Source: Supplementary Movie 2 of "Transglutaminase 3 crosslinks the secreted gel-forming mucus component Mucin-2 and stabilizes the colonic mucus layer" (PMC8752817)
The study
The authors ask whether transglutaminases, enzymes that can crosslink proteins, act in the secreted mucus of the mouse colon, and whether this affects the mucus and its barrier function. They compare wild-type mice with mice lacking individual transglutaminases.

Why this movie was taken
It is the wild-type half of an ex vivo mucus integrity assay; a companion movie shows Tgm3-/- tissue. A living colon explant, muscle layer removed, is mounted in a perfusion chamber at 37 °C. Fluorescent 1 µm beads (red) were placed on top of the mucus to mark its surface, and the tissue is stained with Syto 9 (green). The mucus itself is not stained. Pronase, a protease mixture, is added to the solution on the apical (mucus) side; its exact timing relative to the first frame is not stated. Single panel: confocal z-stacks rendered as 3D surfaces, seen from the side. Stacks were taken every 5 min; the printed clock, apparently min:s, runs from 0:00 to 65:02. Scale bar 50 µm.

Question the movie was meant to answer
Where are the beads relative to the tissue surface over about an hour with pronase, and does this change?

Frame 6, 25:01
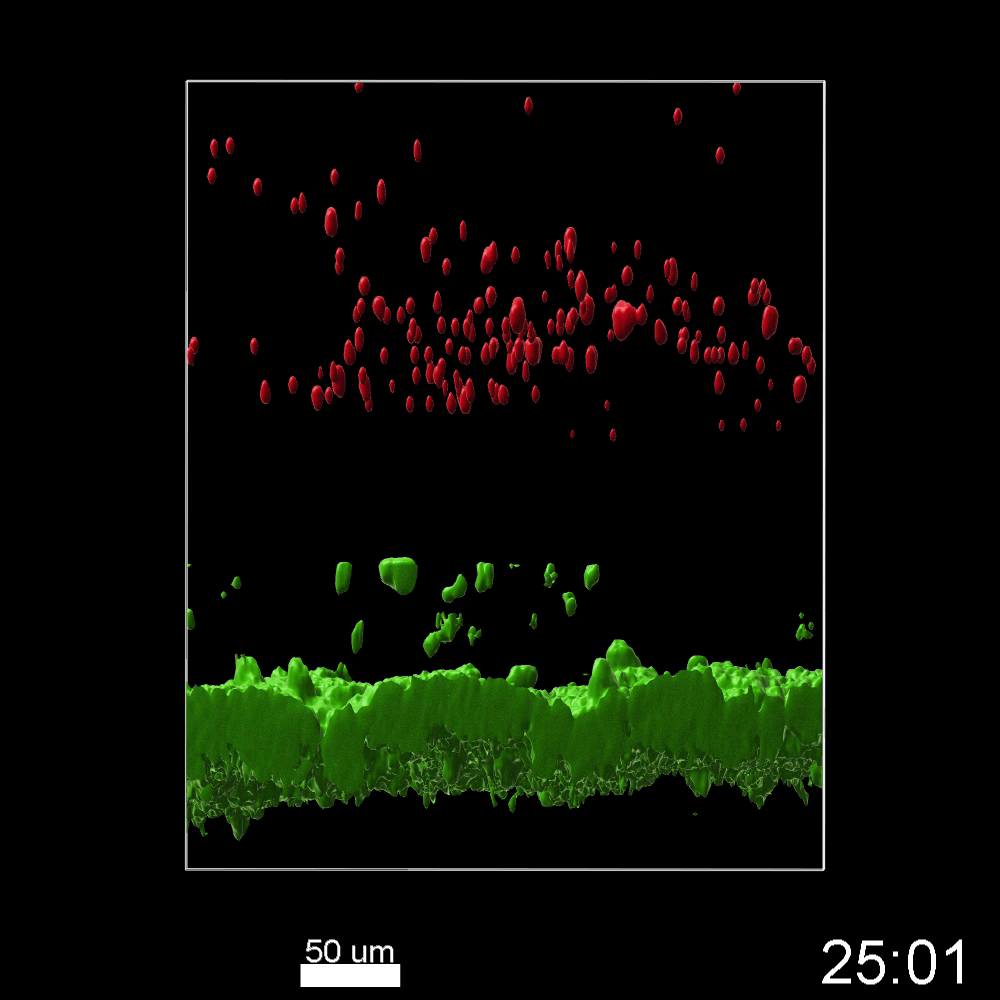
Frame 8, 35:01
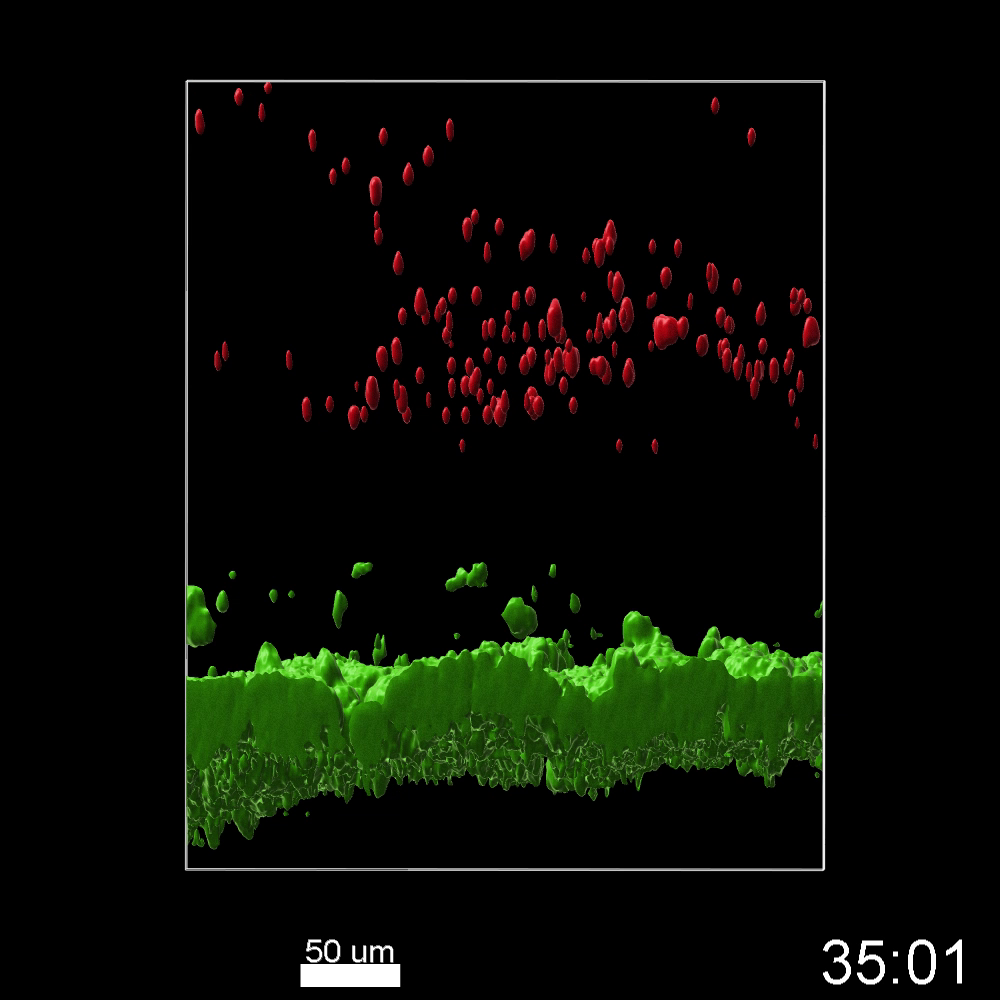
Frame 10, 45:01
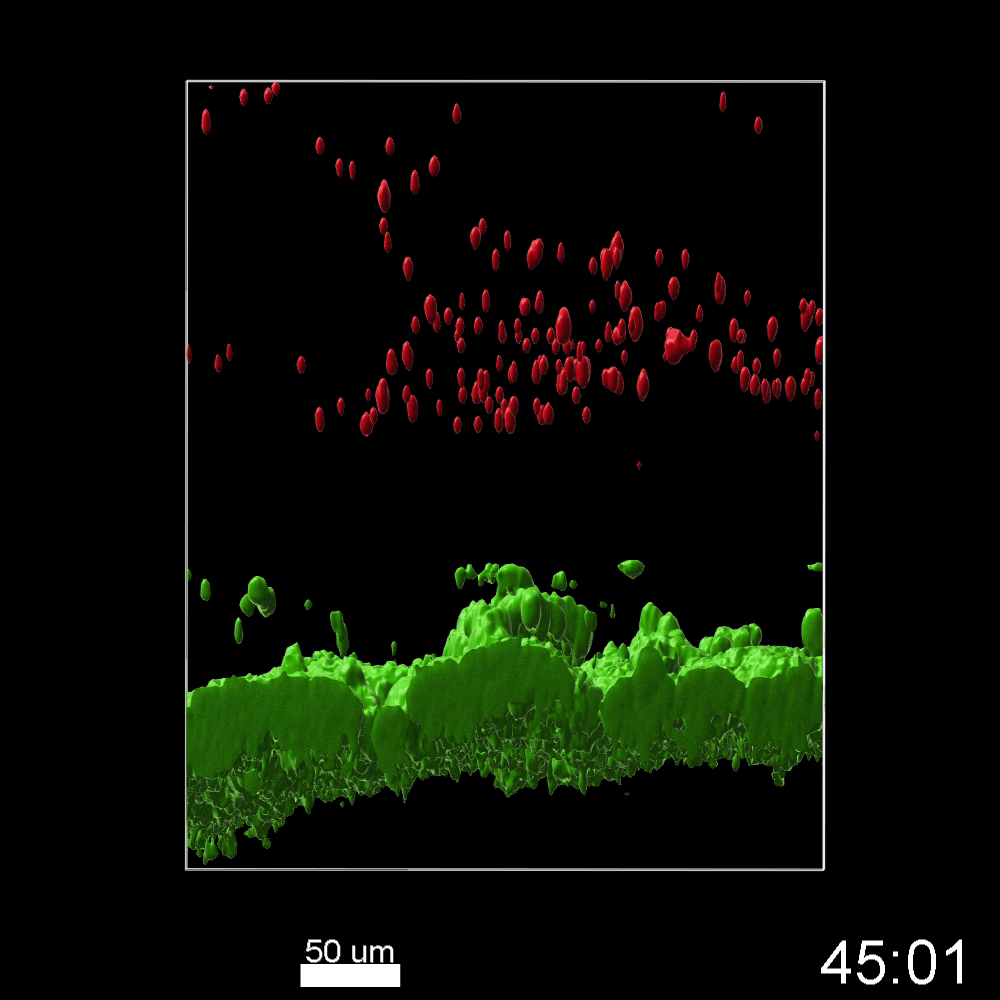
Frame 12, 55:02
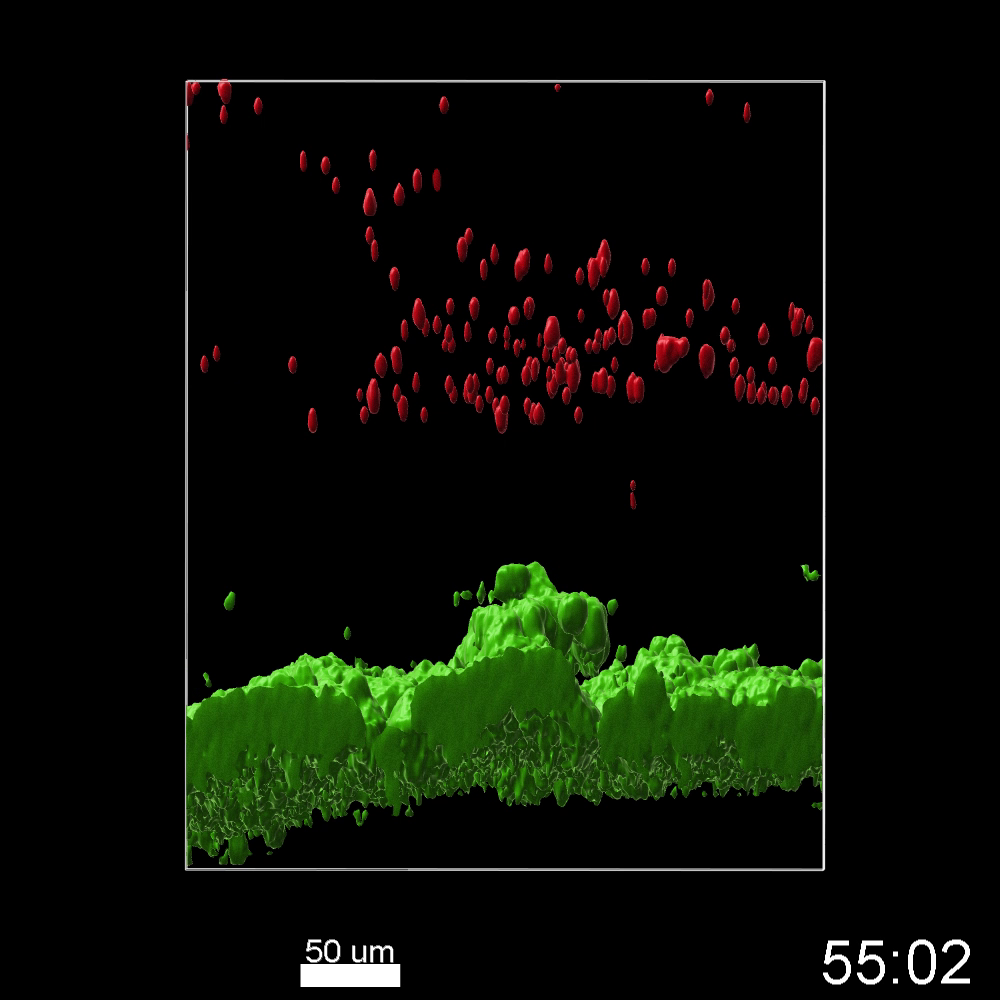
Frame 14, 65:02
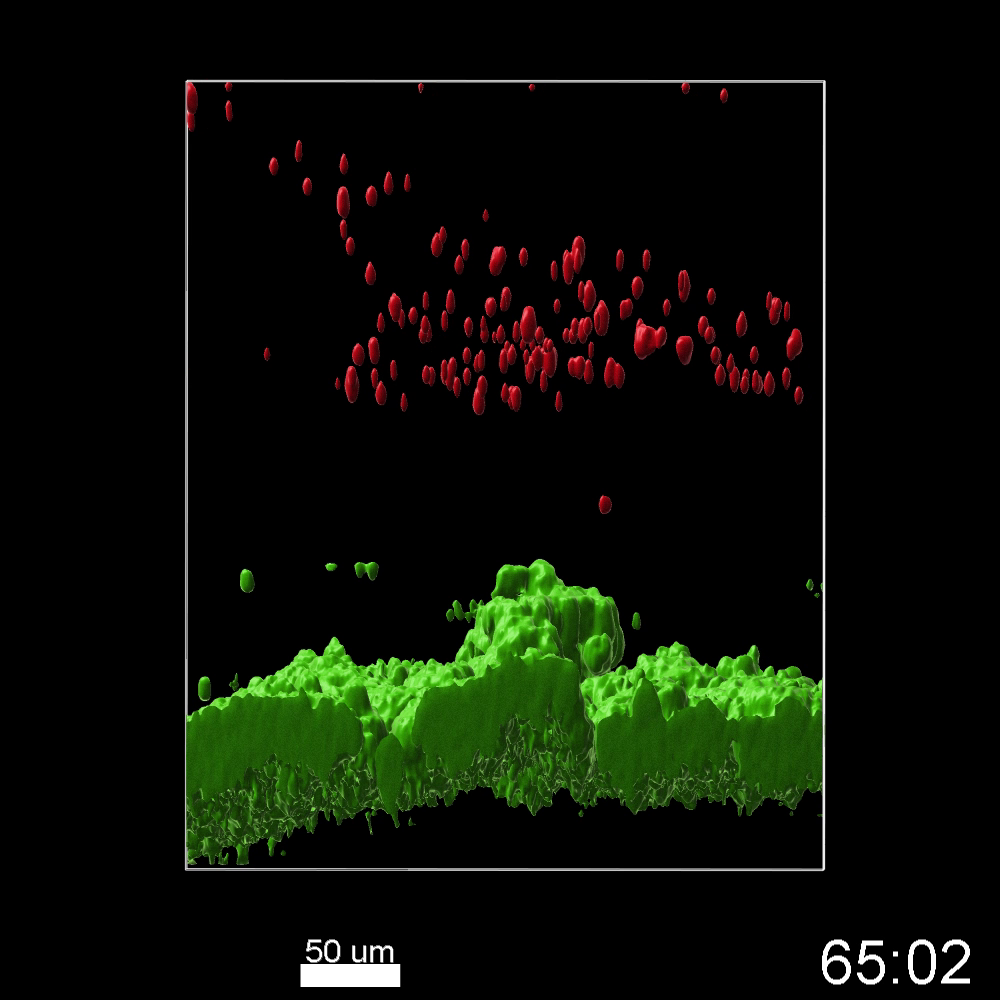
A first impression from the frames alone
The two lowest beads converge and sink together as the epithelium below bulges. Seen: a pair of lowest beads is present in most stacks from 0:00, about 18 µm apart from 5:00 to 35:01. The pair then closes to about 12 µm at 40:01, a few µm at 50:01 and overlap at 55:02 and 65:02. Over 30:01-65:02 it drops about 30-35 µm, while a bright clump in the band ends only about 5-8 µm lower. This revises the notes, which took the second bead as a late arrival. The timing matches the bulge (onset 35:01-40:01), and the pair lies over its cleft flank. Inference: two independently sinking beads need not converge. Converging descent suggests mucus drawn toward a focal sink, such as a local gel collapse, a strand pulled by peeling epithelium, or flow into the opened cleft. It could be the first local failure of an otherwise intact barrier, set by the epithelium below.

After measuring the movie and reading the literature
Two low beads sink while the layer stays
In one protease-treated normal mouse colon, two tiny beads below the main bead layer sank about 20 micrometres and came close together in side view, while 88 other followed beads did not sink as far; the cause is untested.

What counts against the finding comes first. It is one pair of beads in one movie. The depth, the mucus and the pull of the tissue cannot be tested from a side-view rendering. My first bead tracker was too strict to find the pair itself, so its null was withdrawn. With a wider gate, 3 of 190 other neighbouring pairs close by as much. Convergence is therefore uncommon but not special. One bead (A) is not drawn at 45:01, so its identity afterwards is inferred.

The descent holds up better. Colon mucus is a gel that keeps bacteria-sized particles off the epithelium, and here the main bead layer stays up despite protease, as the paper concludes. Two beads below it stayed 18-21 µm apart at near-constant height from 5:00 to 30:01. They then sank 21 and 18 µm by 60:02 after drift removal, or 21-23 µm against 12 nearby beads. None of 88 other beads linked over the same period sank 18 µm; the largest is 13.2 µm, on a doubtful track. Two more beads at the same height were lost after 35:01, so whether low beads elsewhere also sank is open. At 60:02 the pair crosses in side view, and at 65:02 one object without an internal edge has the area of both.

Timing fits the bulge, which grows from 74 to 2,508 µm² between 30:01 and 50:01. That is coincidence of one event with another, not cause. Free settling in watery fluid fits poorly, because such beads would wander about 20 µm per 5 min and these move about 6 µm or less. This assumes polystyrene. Carriage by locally deforming mucus is my leading reading (45%); settling through locally weakened mucus is close behind (30%). A pull by the bulge is about 15%.

The Tgm3-/- movie shows no converging pair (0 of 1). A cluster there reaches down over a floating green body at 36:02, but the whole layer was already sinking.

The paper's text says wild-type beads stayed on top. Fig. 3h plots a lower tail that drops from about 90-105 to about 70-75 µm at 50-60 min, most simply this pair. The descent is thus plotted but unremarked. The nearest other paper I opened, PMC3995753, reports patchy bead mobility in pig intestinal mucus, not joint descent. New is only the link between that tail, two approaching beads and the bulge's timing.

Verdict: a real local descent, an unremarkable-to-rare convergence, and an untested cause.

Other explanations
1. Local protease-thinned or yielding mucus in which the beads settle, unrelated to the bulge: about 30%. For: pronase present, beads denser than buffer, speed below the water limit, apical side drawn without flow (Fig. 2e). Against: little sideways scatter, stillness for 25 min first. Denser or clumped beads would weaken that objection.
2. Late beads are partly different ones: about 15%. For: 10 min gap for A. Against: B is continuous; no other candidate is close.
3. Convergence is only projection or chance: cannot be excluded (3 of 190 pairs close as much). The edge-free final outline is weak evidence against it.
4. Drift, registration or rendering produces the descent: about 10%. Two references (whole band and 12 nearby beads) give the same descent, but the display is a thresholded surface and the tissue moves about 15 µm sideways relative to the band.

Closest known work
PMC8752817 (source, opened by passages and figures): same movie; the descent appears as a violin tail. Left as new: the identity of that tail as two neighbouring beads, their approach and the timing with the bulge.
PMC3995753 (opened by passages), nearest other paper: 1 µm beads in small intestinal mucus are partly immobile and partly diffusive, with very patchy local viscosity. Same: patchiness read from 1 µm beads. Differs: pig jejunum, removed mucus, 50 s tracks, no protease, no joint descent.
PMC11389797 (opened by passages): colon explant mucus growth with 10 µm surface beads; the passages read show no single-bead tracking.
Abstract openings only, not opened: PMC8620232, PMC5596833, PMC10661087 (airway mucus threads and anchored bundles); PMC3387149 (mucin breakdown in ischaemic gut).

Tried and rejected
Strict-gate null, withdrawn because it cannot find the pair. Wider-gate null kept for descent (0 of 88), but it shows convergence is not unique (3 of 190). Gate of 18 µm gives an unchecked link of 34.7 µm. Drift, by whole band and by 12 nearby beads. Smooth band stretching, fitted only to the strict-gate tracks, predicts almost no descent. Free settling in water-like fluid. Pure focal sink weakened by the crossing at 60:02. Tissue registration, affected by the bulge itself, not used for claims about the pair. Depth not recoverable. Literature searches found no matching report.

